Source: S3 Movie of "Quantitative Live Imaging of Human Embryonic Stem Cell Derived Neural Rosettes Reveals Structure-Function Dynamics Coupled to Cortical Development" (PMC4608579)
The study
Human embryonic stem cells (H9 line) are differentiated in culture towards cortical neural cells, which form neural rosettes: multicellular structures with cells arranged around a lumen. The authors film rosettes at two culture stages, early (E-RG, about day 14) and mid radial glial (M-RG, about day 35), and measure the direction and speed of motion relative to the rosette centre.

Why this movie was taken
It is the example of the M-RG stage, with no inhibitor mentioned. The cells carry HES5::eGFP, a cytoplasmic GFP reporter (green) of Notch activity that marks neural stem cells. The file has two parts in sequence, not side by side: first the GFP time-lapse, then the matched phase contrast time-lapse (grey) of the same period. Images were taken every 5 min for about 250 min; no clock is seen in the two frames checked. The 98 frames suggest about 49 per part, but the exact switch point was not checked. Scale bar 50 µm. Rosette outlines are not drawn on the two frames checked.

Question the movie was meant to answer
How do cells move in rosettes at this stage, and what can be seen of the motion in each channel?

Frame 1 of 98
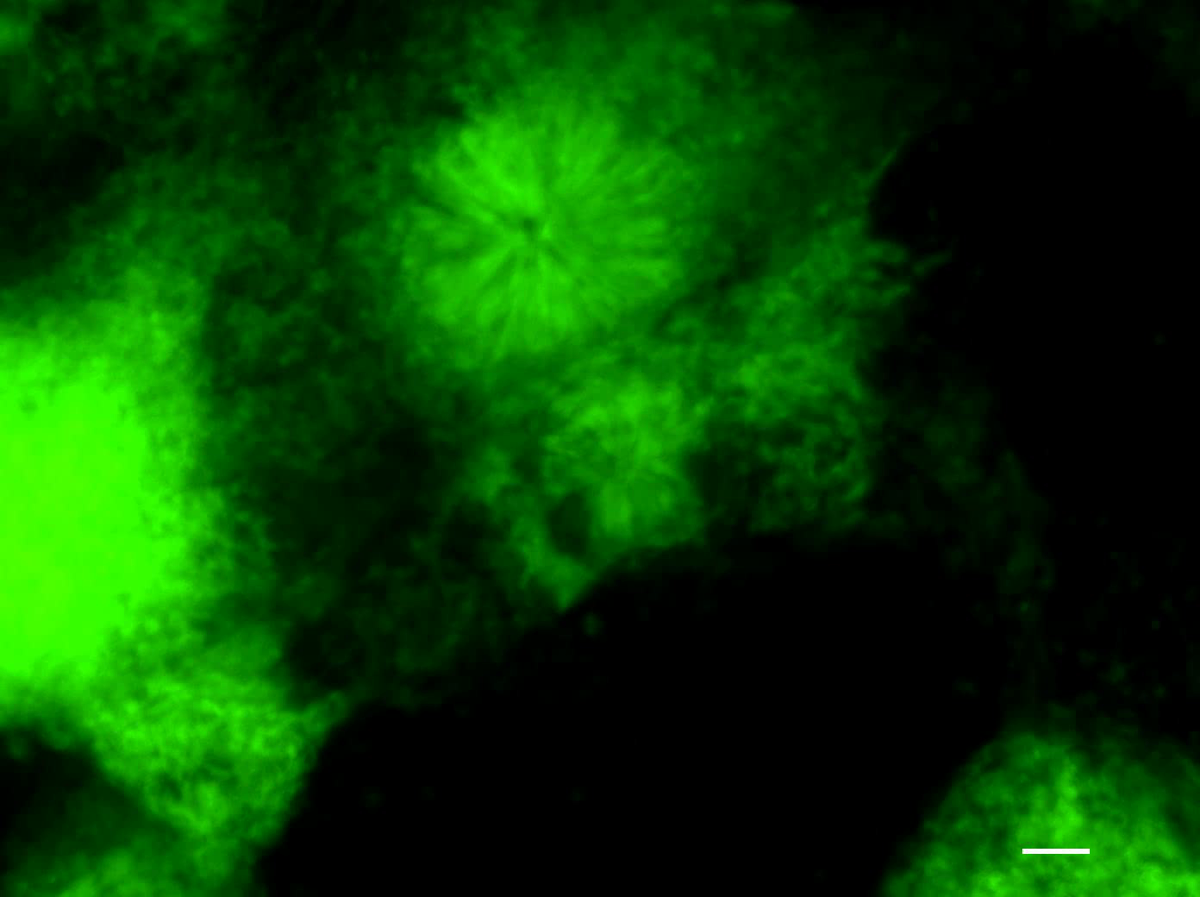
Neural stem cells in this culture have built a rosette, the dish counterpart of a cross-section through the neural tube: elongated radial glia-like cells point their apical ends at a central lumen and send their basal ends outward. In neuroepithelia generally, apical junctions hold the ring together while nuclei shuttle along each cell with the cell cycle, dividing at the lumen and replicating DNA farther out (interkinetic nuclear migration). Notch signalling between neighbours keeps cells as progenitors by inducing HES5, so the GFP reporter marks those with recent Notch activity. The recording asks whether motion at this M-RG stage is still organised toward and away from the lumen, and how fast it is.

One rosette is clearly intact now: GFP-positive processes converge like spokes on a tiny dark centre, probably the lumen, across roughly 200 µm. Around it, reporter-positive cells lie in a meshwork without an obvious common centre, and dimmer tissue probably holds cells with less Notch activity, perhaps differentiating neurons, or cells out of focus. The brightest mass is probably thick, piled-up progenitors; its signal is saturated, so internal movement will be hard to read. Black areas may be cell-free or hold HES5-negative cells, which phase contrast can distinguish. A single frame cannot show motion.

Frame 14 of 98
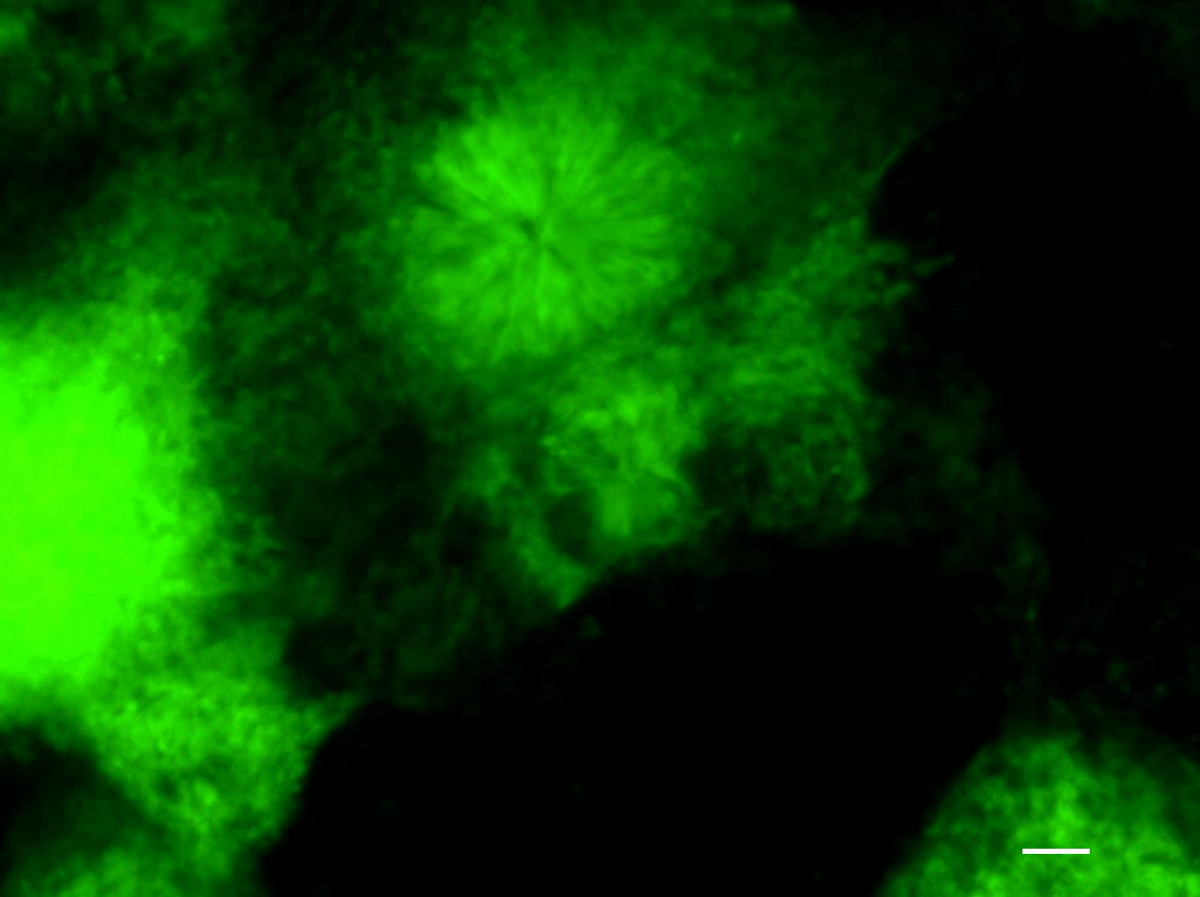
The rosette holds its architecture for about 65 minutes while its progenitors shift within it. The lumen stays within a few micrometres of its starting place and the outer boundary barely moves, so the cells remain anchored around a common apical centre, probably by their junctions, with no sign of the whole ring rotating, migrating or dispersing.

Inside, the fine GFP-positive spokes and the dark gaps between them change shape and brightness, though the radial pattern persists. Because GFP fills the cytoplasm, this probably reflects cell bodies sliding and swelling along their long axes, as in interkinetic nuclear migration; slight focus changes could contribute, and I cannot follow a single cell to the lumen or see a division.

In the neighbouring cluster, reporter-positive cells brighten and lengthen a curved strand along one flank, from about 20 to 37 µm, beside a small dark spot that becomes clearer. Whether the cluster's processes converge on that spot is not yet plain. Overall reporter level looks steady, but GFP is usually long-lived, so a brief drop in Notch activity could go unseen.

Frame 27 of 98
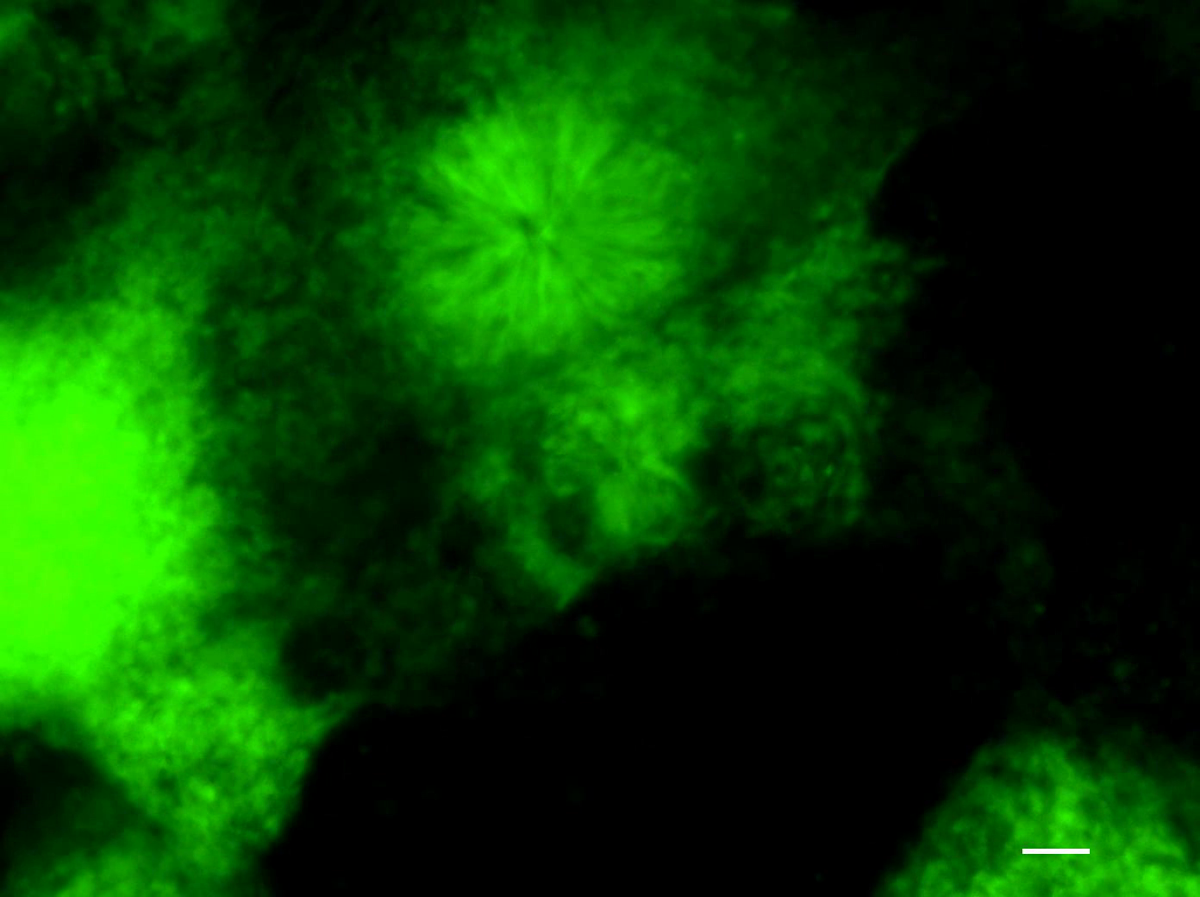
The progenitors now show a net outward shift inside a ring that stays put. Over this second hour or so the GFP texture of the rosette drifts away from the lumen by roughly 0.08 µm/min on average, while tissue elsewhere shows little or none; the lumen, the spoke angles and the rim hold still. Individual fronts go faster: one GFP-rich streak slides about 25 µm outward along its spoke. Slow basalward travel of cell bodies along fixed apicobasal axes would produce this, as in interkinetic nuclear migration, but a shifting texture does not identify nuclei.

One change is abrupt. Near 70 minutes a reporter-poor pocket appears within a frame or two about 40 µm from the centre, then creeps outward. An unlabelled cell body or dying cell pushing between GFP-filled neighbours could open it.

Beside the lumen, a small GFP-rich spot becomes clearer again and persists. It could be bundled apical endfeet or a cell body arriving apically; I see no division.

In the cluster next to the rosette, the curved strand reaches 40 to 50 µm, and reporter-positive processes now fan toward a small dark focus at its inner end. This partial radial order suggests a small or tilted rosette, though no lumen is resolved.

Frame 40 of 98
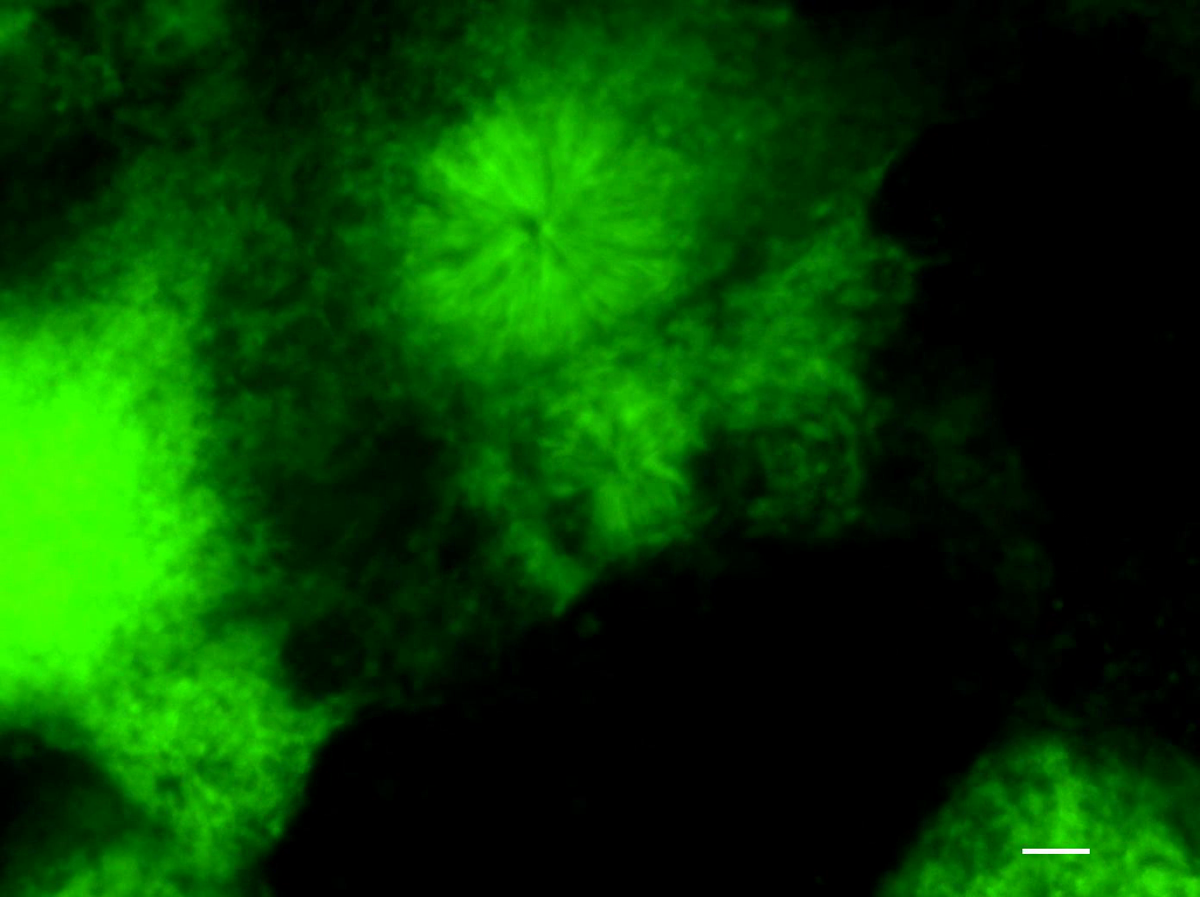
The rosette's progenitors keep their common apical anchor into the fourth hour and go on shifting slowly outward, at about 0.03 µm/min on average and so slower than before. The lumen and rim again stay put, with no swirling. A long dark gap running outward from the lumen keeps its angle and nearly the same contrast, so it is a lasting feature: slim neighbours with little reporter, or a boundary between bundles of progenitors, could produce it.

The GFP-rich spot beside the lumen lasts through the whole interval. Cells rounded for mitosis usually finish within about an hour, so its persistence favours bundled apical endfeet over a single dividing cell.

In the cluster, the curved strand stays bright and about 40 µm long, so it is a stable process or cell and not a passing protrusion. Beneath it, a blunt GFP-rich patch becomes streaked, its processes tapering toward the same small dark focus as the fan above. The converging spokes are more ordered than in most other reporter-positive tissue here, which strengthens the reading of a small or tilted rosette; no open lumen is visible.

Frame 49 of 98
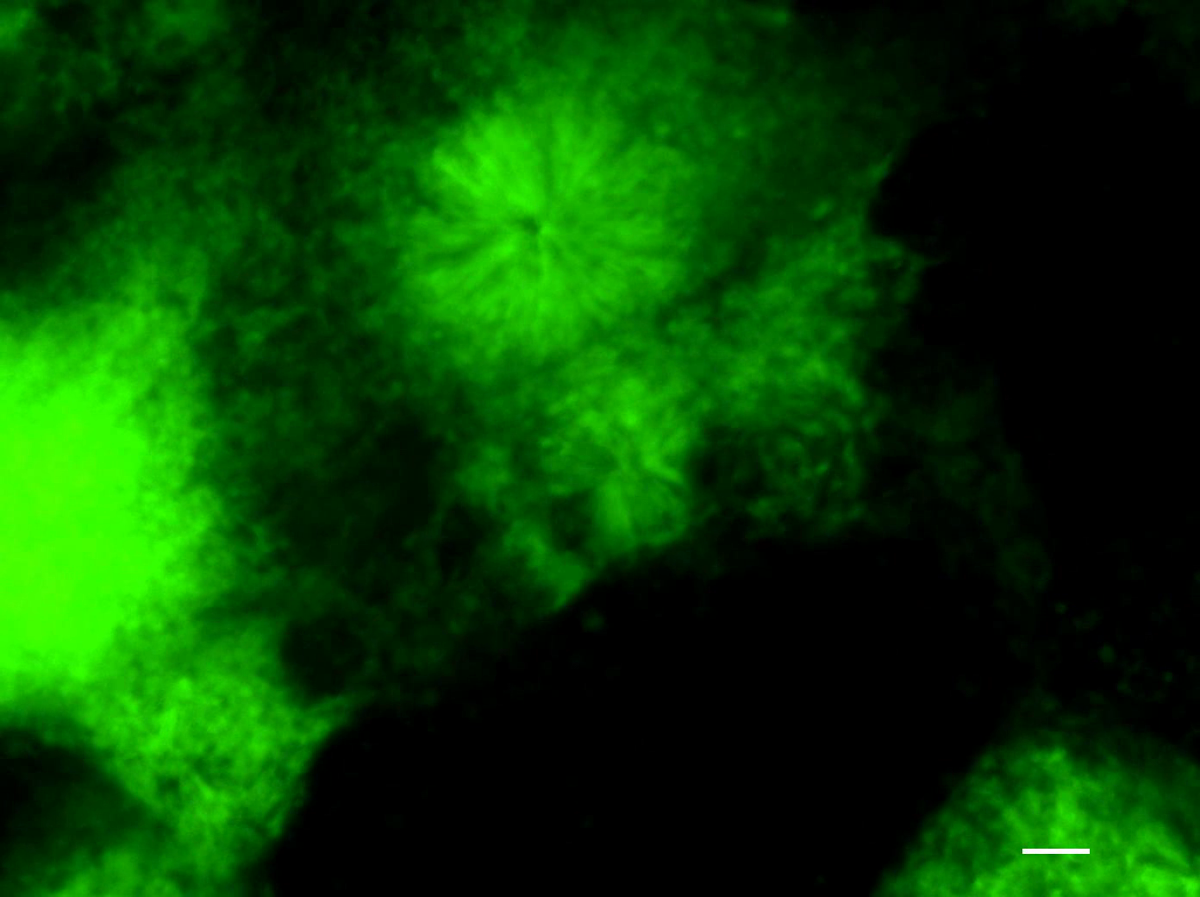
The rosette's progenitors change only modestly over these 45 minutes, and the tissue keeps its apicobasal organisation to four hours. The lumen and rim hold still, and the long dark gap running outward from the lumen keeps its orientation while finer GFP-filled spokes beside it shift in contrast. A gap this durable probably marks a stable low-reporter cell or a boundary between progenitor bundles, rather than one passing cell body. The GFP-rich spot beside the lumen is as strong as before, which continues to fit apical endfeet better than mitosis.

In the adjacent cluster, reporter-positive cells keep their fan toward the small dark focus: the strand persists and the patch beneath it stays streaked and tapered. In the dim group next to it, by contrast, cells have exchanged places so far that little of the starting pattern remains.

Across the hours seen so far, GFP shows radial texture changes within a fixed frame, with a slow net shift away from the lumen that was strongest in the second hour and is now too small to separate from zero. Because neighbouring cytoplasms merge and nuclei are unmarked, this gives a tissue-level bias but not the path or speed of individual cells.

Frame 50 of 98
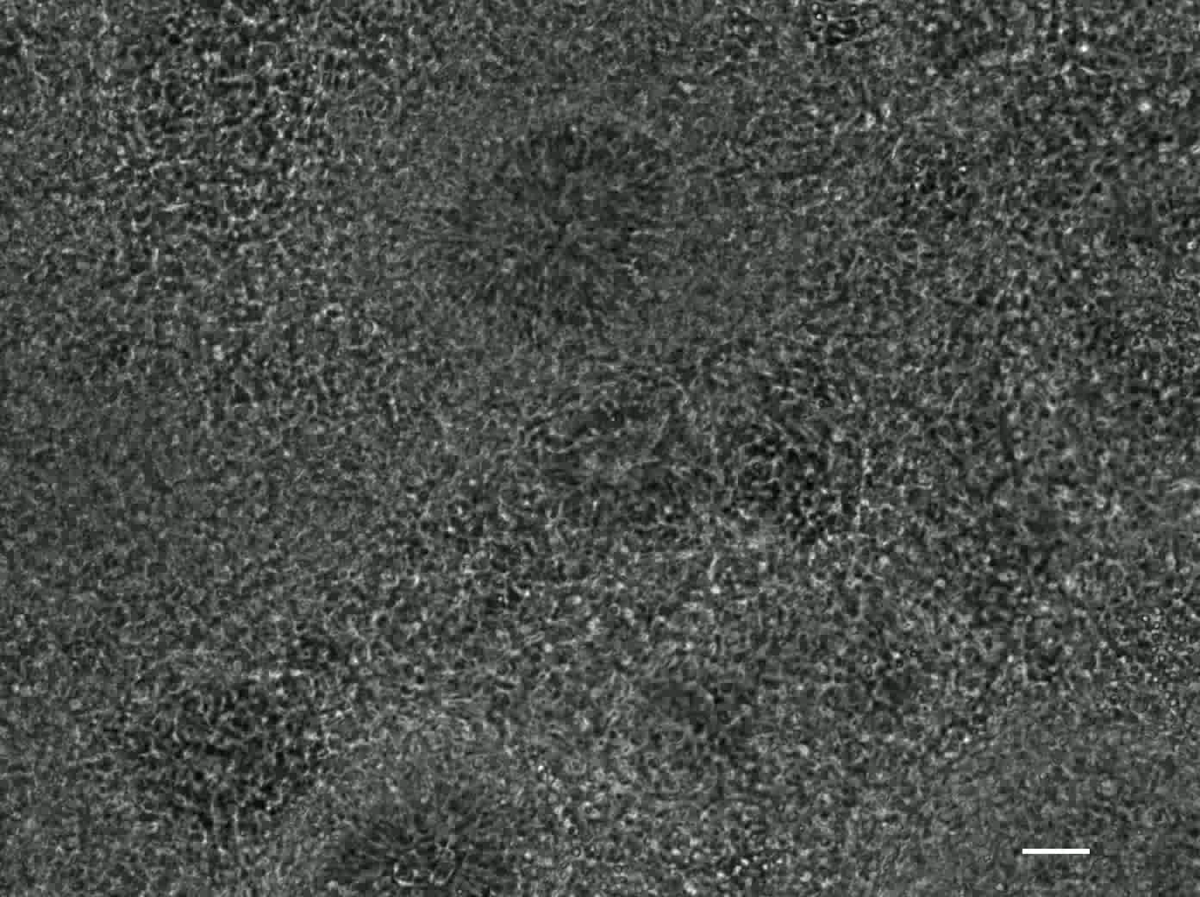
The recording now returns to the start of the same period in phase contrast, so the jump from GFP is a change of view and not a biological event. Phase contrast comes from differences in refractive index and shows every cell, with or without reporter. The main rosette appears as fine radial striations converging within about 15 µm of the GFP centre, so its progenitors' apicobasal alignment is real tissue structure.

The regions without GFP prove densely packed with cells, so they are not cell-free: these cells have little HES5 activity and may be intermediate progenitors, differentiating neurons or another lineage. In this reporter line, many progenitors at the M-RG stage are HES5-negative (PMC4383005). One such region contains a second rosette, with radial cells around a bright-edged lumen, so rosette architecture can exist here without detectable reporter.

In the adjacent GFP-positive cluster, cells curve around a pale, elongated centre. With the fan of processes seen there in GFP, this fits a small or tilted rosette. Motion must await later phase frames.

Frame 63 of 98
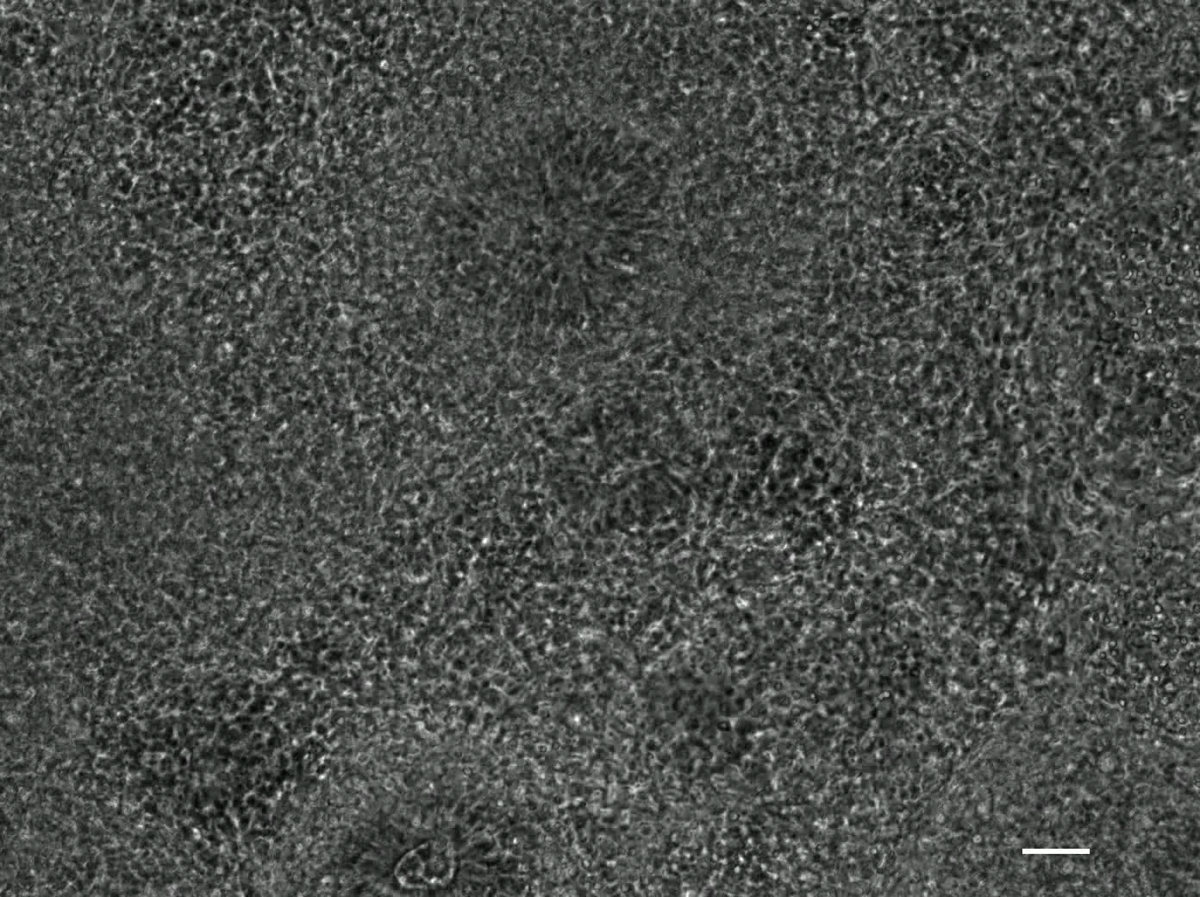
The main rosette's progenitors keep their radial alignment through the first hour in phase contrast while their contents shift. Striations still converge on the same centre. On one side a faint bright crescent, probably the edge of a cell body, moves outward along its spoke from about 66 to 76 µm from the centre in the last half hour without changing angle. At the very end, on another spoke, a phase-bright body draws out into a streak pointing at the lumen and starts inward. So single objects can be followed in both directions along the apicobasal axis, although most unlabelled neighbours are too crowded.

In the reporter-poor second rosette, the upper edge of the lumen sharpens, turning a bright lower arc into a nearly continuous loop about 45 µm across, with radial cells still surrounding it. The apical surface may be changing shape through fluid pressure or junctional tension, or focus may reveal more of its rim.

The pale centre in the GFP-positive cluster closes within about 20 minutes, and by the end cells lie in arcs around the same area, so a small or tilted rosette remains possible. Cells between rosettes rearrange without common orientation.

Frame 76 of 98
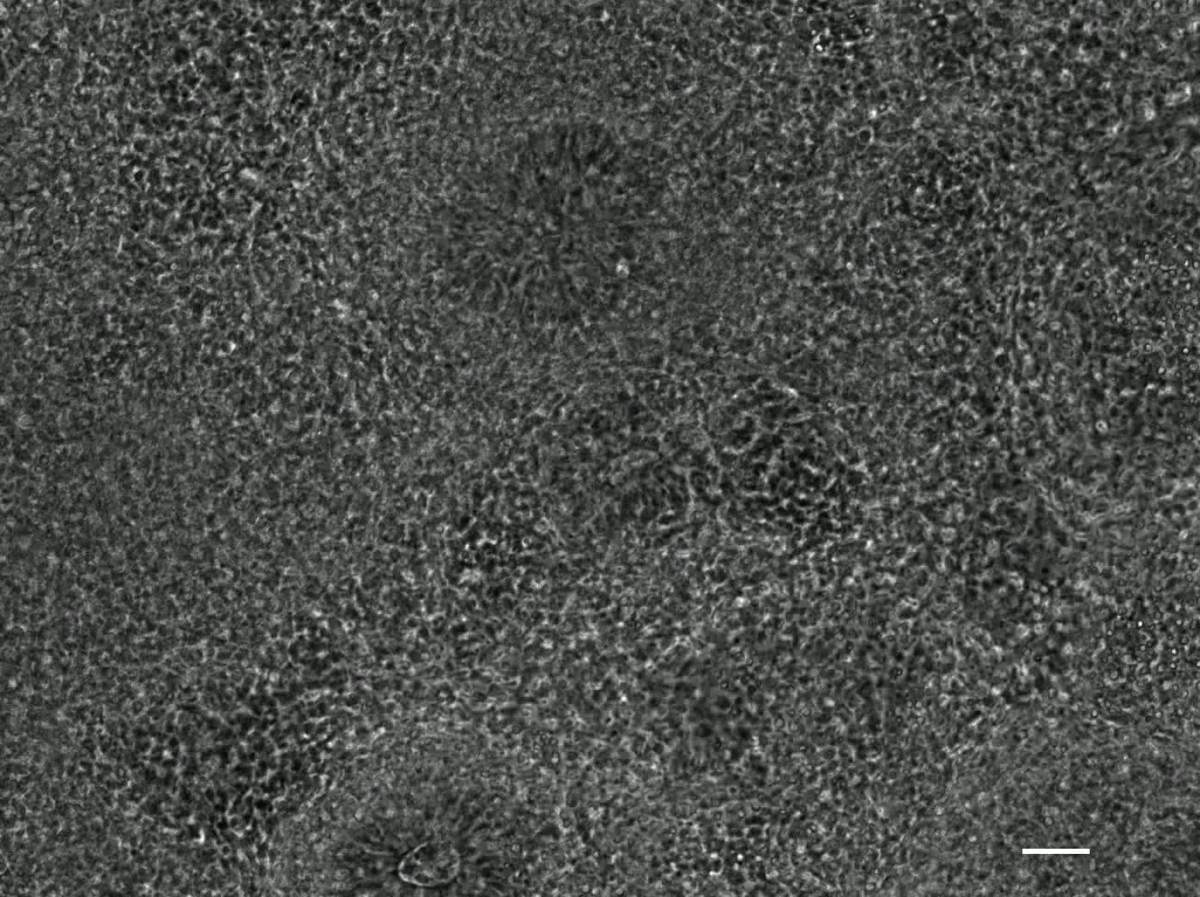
The main rosette now shows traffic along its spokes that can be followed. A phase-bright body that began near the outer half sweeps inward as a stretched streak, covering about 37 µm in roughly 15 minutes, rounds up 35 µm from the centre, pauses for some 25 minutes, then travels back outward to 54 µm by 130 minutes, at about 0.6 µm/min and without leaving its radius. On the far side, the crescent-edged body continues outward from about 76 to 94 µm at 0.3 µm/min. Fast inward and slower outward travel on fixed radii resembles interkinetic nuclear migration, in which nuclei go apical in G2 and basal in G1 (PMC4309187). But the bright body stops short of the lumen and is small, so a dying cell or fragment carried between progenitors is as likely. At 70 minutes the GFP record opens a reporter-poor pocket near the same spot.

Texture in the rosette turns over at least as fast as in the tissue outside; what distinguishes the rosette is that its radial plan survives.

The reporter-poor rosette keeps its lumen and radial cells; only part of the upper rim comes and goes, so steady opening is not supported.

In the GFP-positive cluster, cells line up in concentric arcs around a centre, about 50 µm across, most clearly between 75 and 115 minutes, then flatten into a row.

